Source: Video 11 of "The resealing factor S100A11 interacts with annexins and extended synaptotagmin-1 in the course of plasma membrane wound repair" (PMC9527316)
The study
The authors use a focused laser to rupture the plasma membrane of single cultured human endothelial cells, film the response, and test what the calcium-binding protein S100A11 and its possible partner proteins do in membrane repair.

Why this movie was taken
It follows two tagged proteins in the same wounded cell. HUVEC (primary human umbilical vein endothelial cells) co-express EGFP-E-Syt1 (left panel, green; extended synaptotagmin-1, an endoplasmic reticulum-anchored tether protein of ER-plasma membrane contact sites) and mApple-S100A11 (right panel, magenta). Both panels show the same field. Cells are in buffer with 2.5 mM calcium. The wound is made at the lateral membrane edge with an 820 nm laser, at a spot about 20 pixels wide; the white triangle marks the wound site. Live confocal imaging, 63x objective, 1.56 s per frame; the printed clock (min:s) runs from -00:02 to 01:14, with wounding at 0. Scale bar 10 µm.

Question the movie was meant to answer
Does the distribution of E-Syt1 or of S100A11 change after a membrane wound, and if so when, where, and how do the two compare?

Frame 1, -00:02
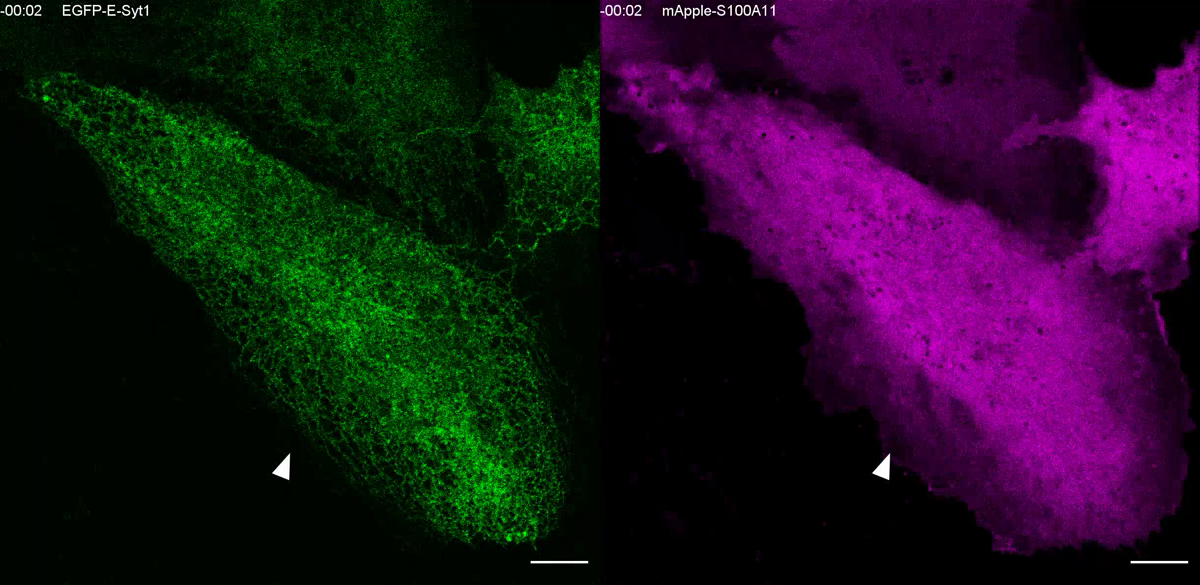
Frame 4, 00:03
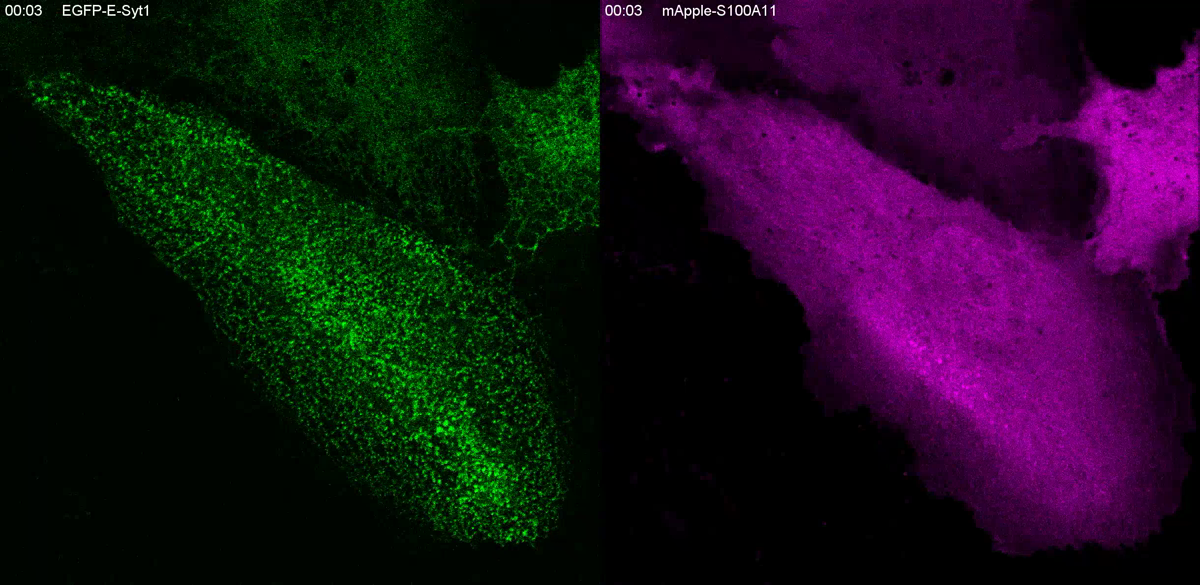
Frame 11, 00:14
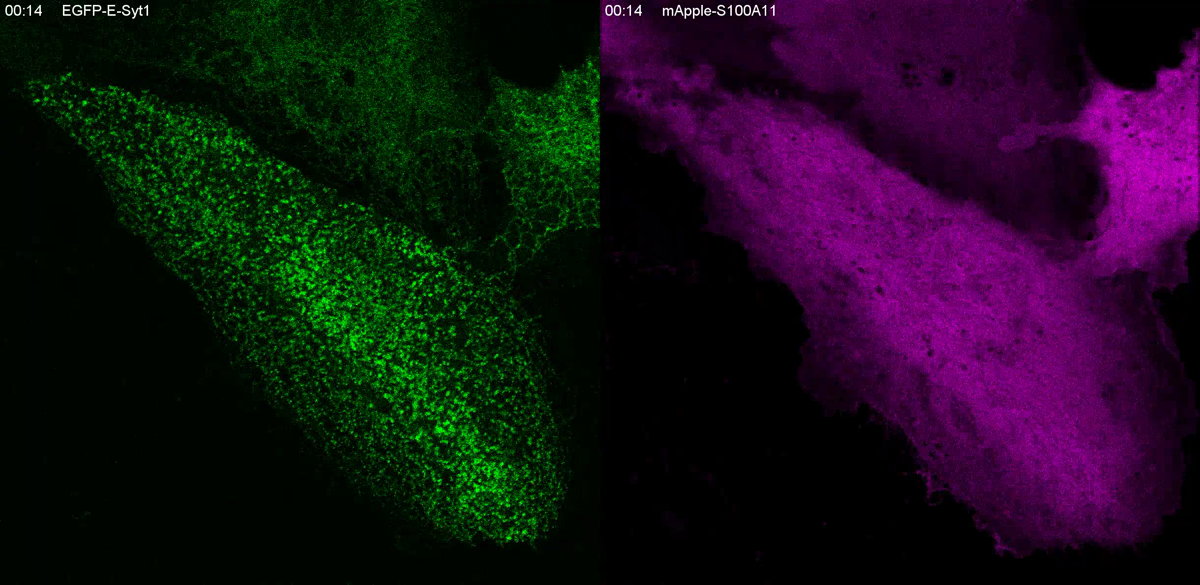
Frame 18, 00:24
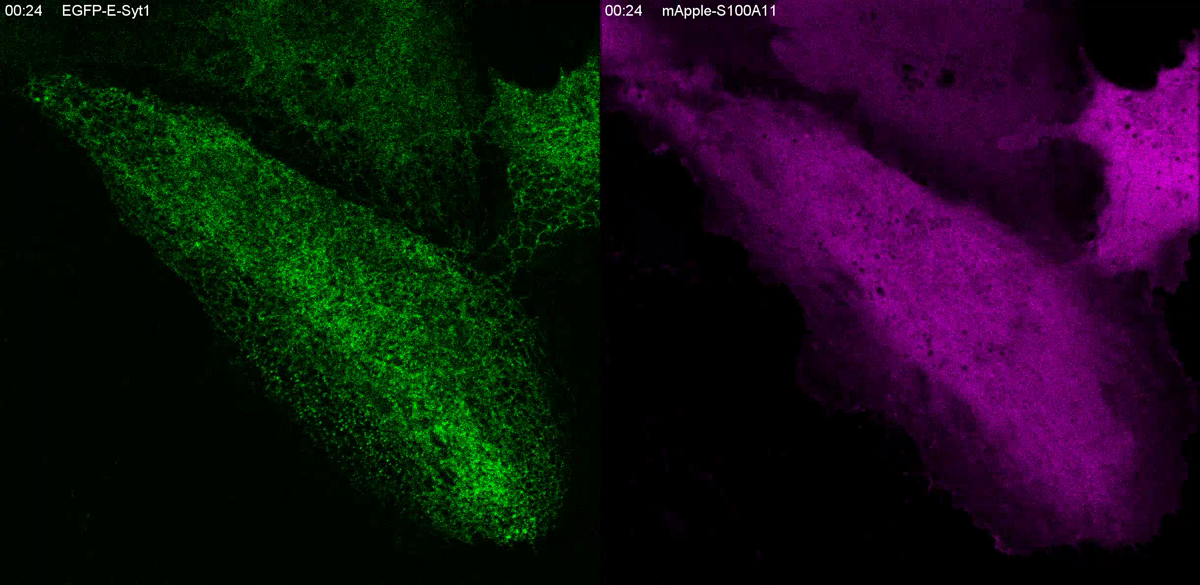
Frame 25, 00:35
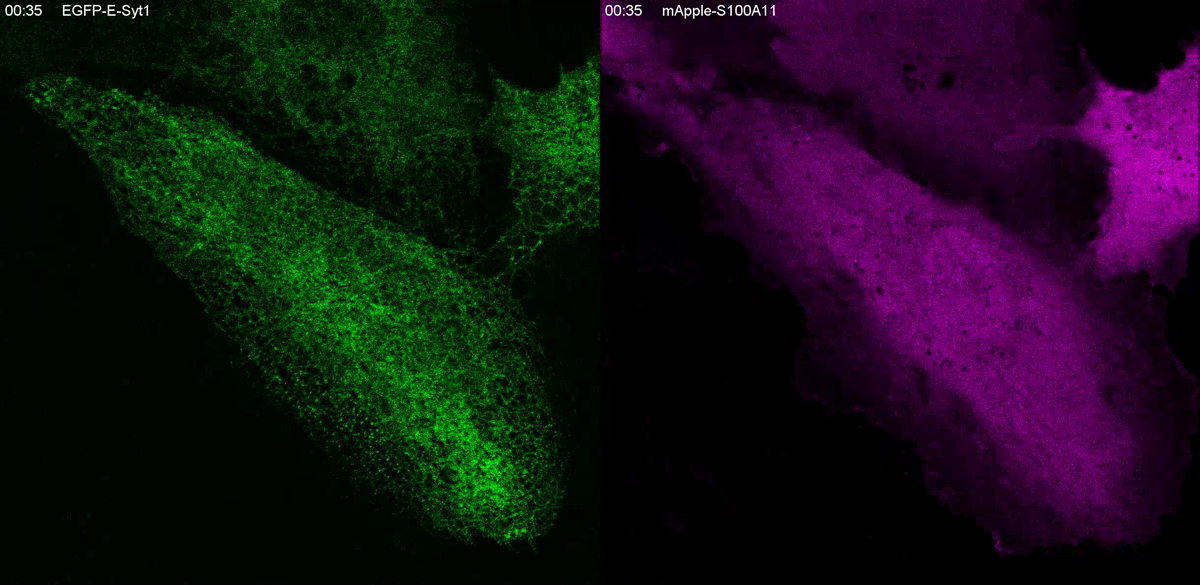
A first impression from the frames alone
S100A11 joins E-Syt1 puncta for a few seconds, then leaves while the puncta persist. Frames: E-Syt1 is punctate from 00:01. Bright S100A11 spots appear on the flank from 00:01 and, as the notes record, tend to coincide with E-Syt1 puncta, with weaker overlap across the cell. S100A11 is essentially smooth again by about 00:14 while E-Syt1 puncta are still prominent. Known: S100A11 needs high calcium to dock annexins, and E-Syt1 C2 domains respond to calcium at the plasma membrane. Inference: the two proteins may read one calcium pulse with different thresholds or off-rates. Alternatively, S100A11 may help form the contacts and then be released. A soluble S100 protein visiting ER-plasma membrane contacts during repair is not implied by the background.

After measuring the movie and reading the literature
Repair protein briefly visits E-Syt1 spots after wounding
In one laser-wounded cell, S100A11 gathers for a few seconds on many of the same small spots as the endoplasmic reticulum tether E-Syt1 and is gone before those spots dissolve, a brief meeting that the source paper already reports from this same cell.

When a cell is torn, calcium floods in. In this one cell E-Syt1, an ER tether, turns from a network into puncta by the first frame after the wound, and S100A11 lights up as small spots on the wound-facing flank. Do the two really meet, and does S100A11 leave first?

The cause cannot be tested here: there is no calcium indicator, no dual-label mutant or depletion movie, and no second dual-label cell. What can be seen, in 1 of 1 movie, is the meeting and the parting. Fine-scale correlation is zero before wounding, 0.24 at frames 5-8 (shifted null 0 +/- 0.011), and zero by frame 13, when E-Syt1 is still punctate. The 32 flank spots held over frames 3-4 lie on E-Syt1 signal beyond all 160 shifted controls, and do not match the pre-wound ER. They fade in about 3-5 s. Bleed-through predicts a constant channel ratio; it rises from zero and returns to zero.

Several measurements limit this. Only 14 of 32 spots lie within 2 px of a punctum peak, against 16% by chance. Cell-wide overlap is weak and matches pre-wound ER slightly better than the puncta, so it may partly be general texture or a small focus or shape change. Moderate-contrast spot counts climb again later; only the high-contrast spots are transient.

Two calcium readers releasing at different times is the simplest account, but it is inference. Whether S100A11 helps build the contacts cannot be ordered at 1.56 s per frame.

The paper reports the finding outright. Its text, the title of this video and Figure 6A, made from this cell, state immediate but transient co-localisation, and the Discussion calls the S100A11 spots short-lived. Figures S8 and S9 add E-Syt1 mutants and the calcium-free control. I found no overlap statistic and no plot of the separation; those are refinements.

One loose end: in Video 12, one cell with E-Syt1 and E-Syt2 knocked down, 20 S100A11 front spots appear at frame 3 (contrast 0.003 to 0.170, and 0.047 by frame 5). Knockdown leaves roughly 10-17% protein, the moderate-contrast count rises only from 13 to 20 and is as high later, and there is no E-Syt label. This is a hint, from one cell, that the spots may not need E-Syts. Counting spots in many control and knockout cells with an independent contact-site marker would settle it.

Verdict: real, and already in the source paper.

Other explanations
1. EGFP bleed-through: about 2%. Predicts a constant slope dM/dG; the slope goes from about 0 to 0.069 and back to 0 while puncta contrast is still above baseline. The single-label test was not available.
2. Chance overlap of dense puncta: about 1% for flank spots, 0 of 160 shifts reach the observed value.
3. Shape or focus change giving both channels shared texture: about 10% for flank spots, about 45% for the weak cell-wide part. For: dark vesicles fade at frames 3-8, match to pre-wound ER. Against: flank spots match puncta and not pre-wound ER.
4. S100A11 helps build the contacts and is released: about 8%. Order cannot be tested at 1.56 s per frame; E-Syt1 puncta also form where bright S100A11 spots are absent.
5. S100A11 binds the same membrane sites independently of E-Syt1/2: about 25%, overlaps with the best account. For: 20 spots in Video 12, contrast 0.003 at frame 2, 0.170 at frame 3, 0.067 and 0.047 at frames 4-5; skew -1.13 to +0.30. Against: one cell, residual protein, fewer spots than Video 11, and at threshold 0.12 the count only goes 13 to 20 and is 18-28 in later frames, so the transient rests on high-contrast spots (0 to 13 to 4 to 0 at threshold 0.16), skew and the fade of picked spots.

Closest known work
Nearest: PMC9527316 (opened; the source), same cell and same claim. What is left beyond it is only the shifted-image statistics and the timing of separation in this one cell.
PMC4906250 (opened, passages): S100A11 is mainly on ER and with annexin A1 tethers ER-endosome contacts; different contact, no wound, no seconds-scale visit.
PMC10988696 (opened, passages): S100A11-annexin A2 FRET rises with ionomycin and calcium; no E-Syt1, no contact puncta in passages read.
PMC11387490 (opened, passages): S100A11 and annexin A2 in septin-actomyosin repair domains after pore-forming toxin, minutes scale; no E-Syt in passages returned.
PMC6408583 (not opened, abstract only): E-Syt1 rearranges STIM1 clusters at ER-plasma membrane contacts.

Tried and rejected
Whole-cell bright-spot counts did not isolate the event even in Video 11 (94 at frame 2, 145 at frame 3, then 126-182), so the same counts in Videos 5, 8 and 9 say nothing about front spots. A reading that S100A11 simply coats the ER rested on the cell-wide match to pre-wound ER; it fails for the flank spots and stays open for the faint cell-wide part. Bleed-through and chance overlap rejected. Video 5 is about 33% saturated in its blue display channel; read in green it is unsaturated but ambiguous. Video 9 as a calcium-mutant control: mask partly outside the wounded cell, not used. Neighbour-cell control was lost to output truncation, not used.

